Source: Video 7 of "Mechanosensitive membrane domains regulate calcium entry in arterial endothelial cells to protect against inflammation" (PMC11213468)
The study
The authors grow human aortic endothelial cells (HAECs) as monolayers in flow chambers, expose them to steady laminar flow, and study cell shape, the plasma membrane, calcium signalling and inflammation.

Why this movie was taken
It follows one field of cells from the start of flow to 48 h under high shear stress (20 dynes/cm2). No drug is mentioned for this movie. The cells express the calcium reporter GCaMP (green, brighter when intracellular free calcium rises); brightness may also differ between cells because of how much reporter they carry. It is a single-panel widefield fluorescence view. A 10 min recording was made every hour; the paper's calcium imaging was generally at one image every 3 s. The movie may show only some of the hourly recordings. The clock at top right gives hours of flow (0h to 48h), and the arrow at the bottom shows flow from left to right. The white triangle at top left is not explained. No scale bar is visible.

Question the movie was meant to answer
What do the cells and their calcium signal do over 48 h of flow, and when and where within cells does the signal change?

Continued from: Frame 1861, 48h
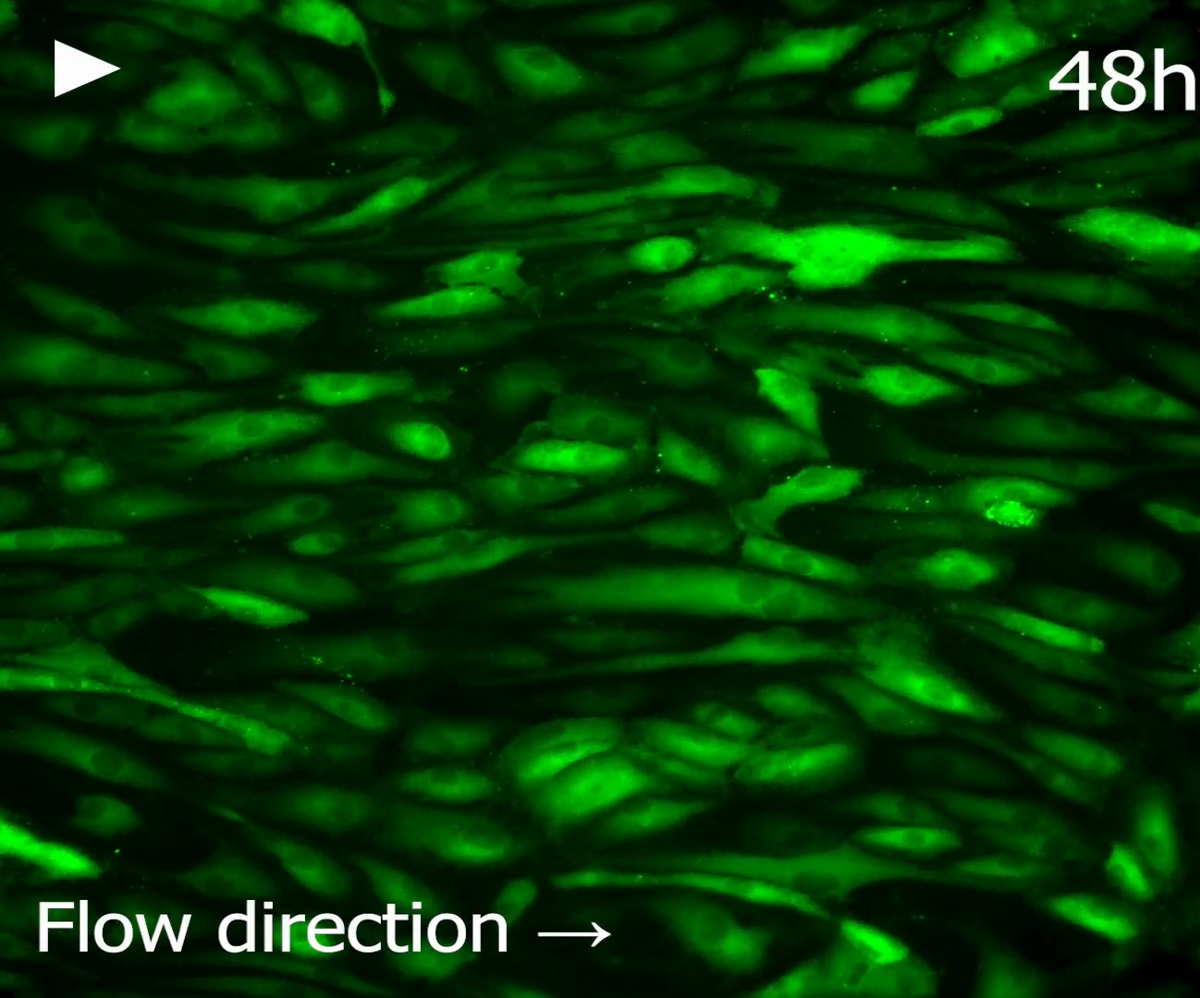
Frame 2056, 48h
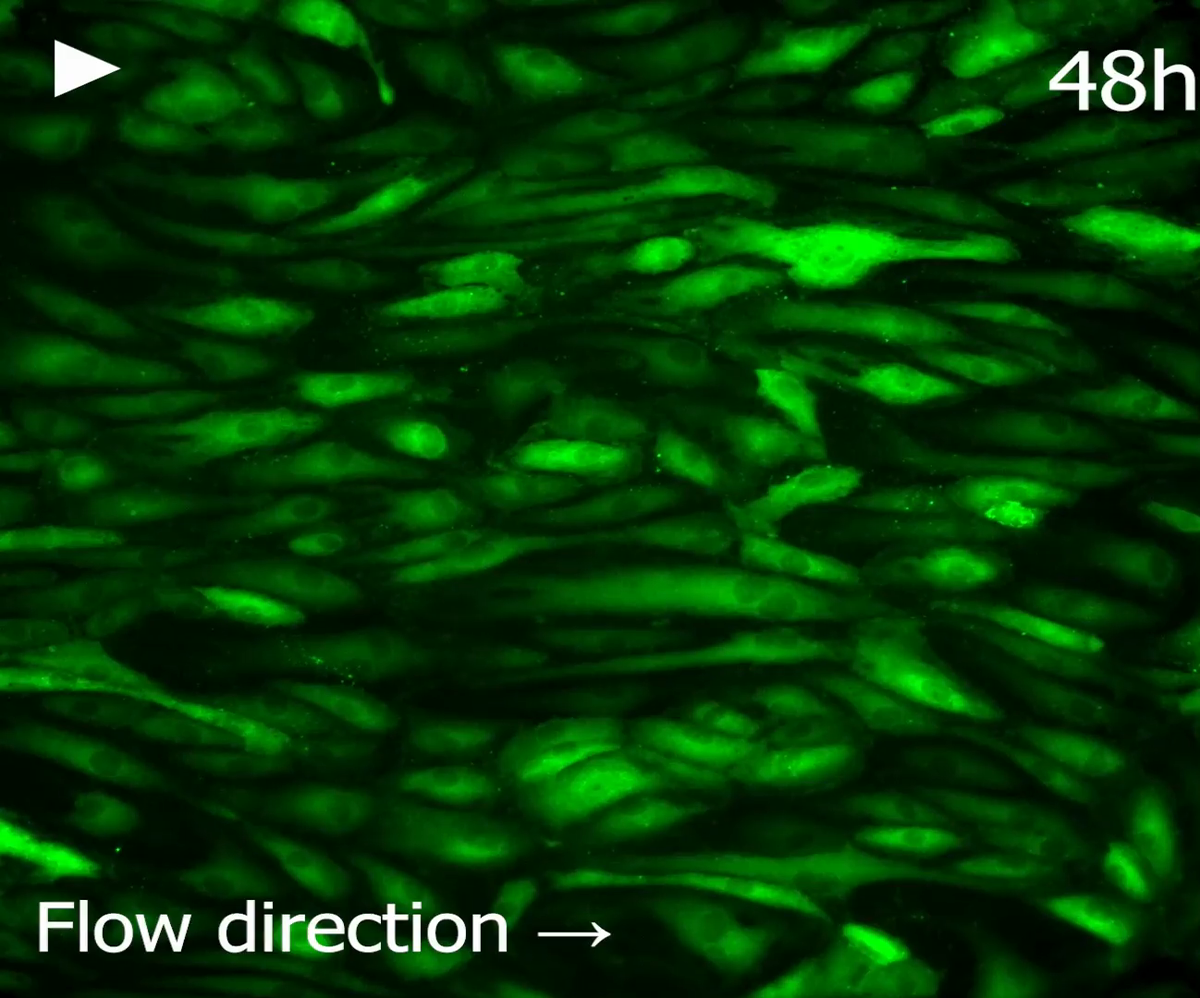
In these last minutes at 48h, the aligned endothelial layer keeps signalling both locally and through one whole cell. About 8 min in, an oblique cell in the crowded lower cluster brightens throughout, to more than two and a half times rest, and is dark again by the next sample 12 s later. It does not reshape and its neighbours do not follow, so this is a cell-wide calcium transient, probably amplified by ER release. About seven other sites flash briefly, mainly at tapered ends: among them are the short downstream tail of a small bright upstream cell, the tip of the narrow spindle near the dark lower area, and, weakly, the slender mid-layer cell.

Single cells also adjust their margins. The curved cell in the middle narrows its broad, pale upstream foot, which becomes spiky while its bright downstream body barely moves, probably as lamellar actin collapses into ruffles or retraction fibres. The beam-like process of the upstream cell slowly dims toward its downstream end; thinning explains this as well as falling calcium.

The apoptotic-looking cluster remains attached to its neighbour, and the crowded lower cells are not fully aligned. No layer-wide rise appears.

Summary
Aortic endothelial cells sense shear through the membrane, channels and junctions. In other work, calcium entry or ER release then helps drive cytoskeletal remodelling. At 0h this layer had no common axis, and cells divided, respread and remodelled individually. An early streamwise bias at 2–5h was lost by 11–12h; lasting alignment then built up in patches from about 16h, as spindles slid past one another. The share of the layer within 30° of the flow was about 68% at 4h, 48% at 11–12h, 65% at 20h, 80% at 29h and nearly all at 46–48h. Actin bundles, adhesions and junctions probably turned over together to allow this. The layer also lost cells: one suspected dying body was gone by 37h, and another became granular at 47h. Calcium signals were brief and local or confined to one cell. At 0–1h a spindle fired whole-cell waves, and a few other cells flashed at margins with no shared direction. At 24–25h few sites were active. At 46–48h about seven or eight sites flashed in each 10 min recording, mostly tapered ends and, where the owner could be traced, downstream ends. One crowded cell also fired throughout at 48h.

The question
The movie answers both parts. Cells become elongated and streamwise over about two days, not monotonically in this field; a second field of the study (Video 8) also aligned mainly after about 14h. Calcium rises as flashes that mostly fade within about 25 s, many recurring at the same downstream tip without shape change. The pale mid-layer cell flashed there at 24h and twice at 25h, a streamwise cell at 31h, a pale upstream cell at 41h, 45h and 46h, and the slender cell repeatedly at 46–47h. Under the same detection, brief local events were rarer at 24–25h than at 46–48h, so rear signalling probably becomes more common as cells align. Comparison with 0–1h is uncertain because moving debris and reshaping cells confuse the count. Steady bright rears (20–34h) are different: they track cell shape, so thickness probably produces them. The layer never flashed together. Its mean GCaMP signal fell by about a fifth over the first 9h and then rose slowly by about half by 48h, which could be expression, packing or focus as easily as calcium. The channel responsible cannot be identified here.

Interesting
1. Downstream tips of aligned cells flash repeatedly (24–48h). Shear-gated entry, or Piezo1 gated by myosin traction at a trailing end as in other cells (PMC6685976), could explain this. The place and speed are clear for several cells, the cause a guess. Stopping or reversing flow, removing external calcium, and blocking Piezo1, P2X4, TRPV4 or MLCK would separate them.

2. Whole-cell transients occur in isolated cells (0h, 1h, 6h, 48h), and at 0–1h they ran from the upstream end downstream within about 12 s, with no spread to neighbours. ER release may amplify a local trigger. The waves are clear, the source unknown. SERCA or IP3-receptor blockade with faster imaging would test it.

3. A rounded body fragmented at 47h while held against a neighbour that had curled towards it by 44h and later broadened. Neighbours might retain or engulf dying cells, preserving the barrier under flow. Apoptosis is likely; engulfment is uncertain. Annexin V, a caspase reporter, a membrane label in the neighbour and confocal sections would distinguish uptake from attachment.

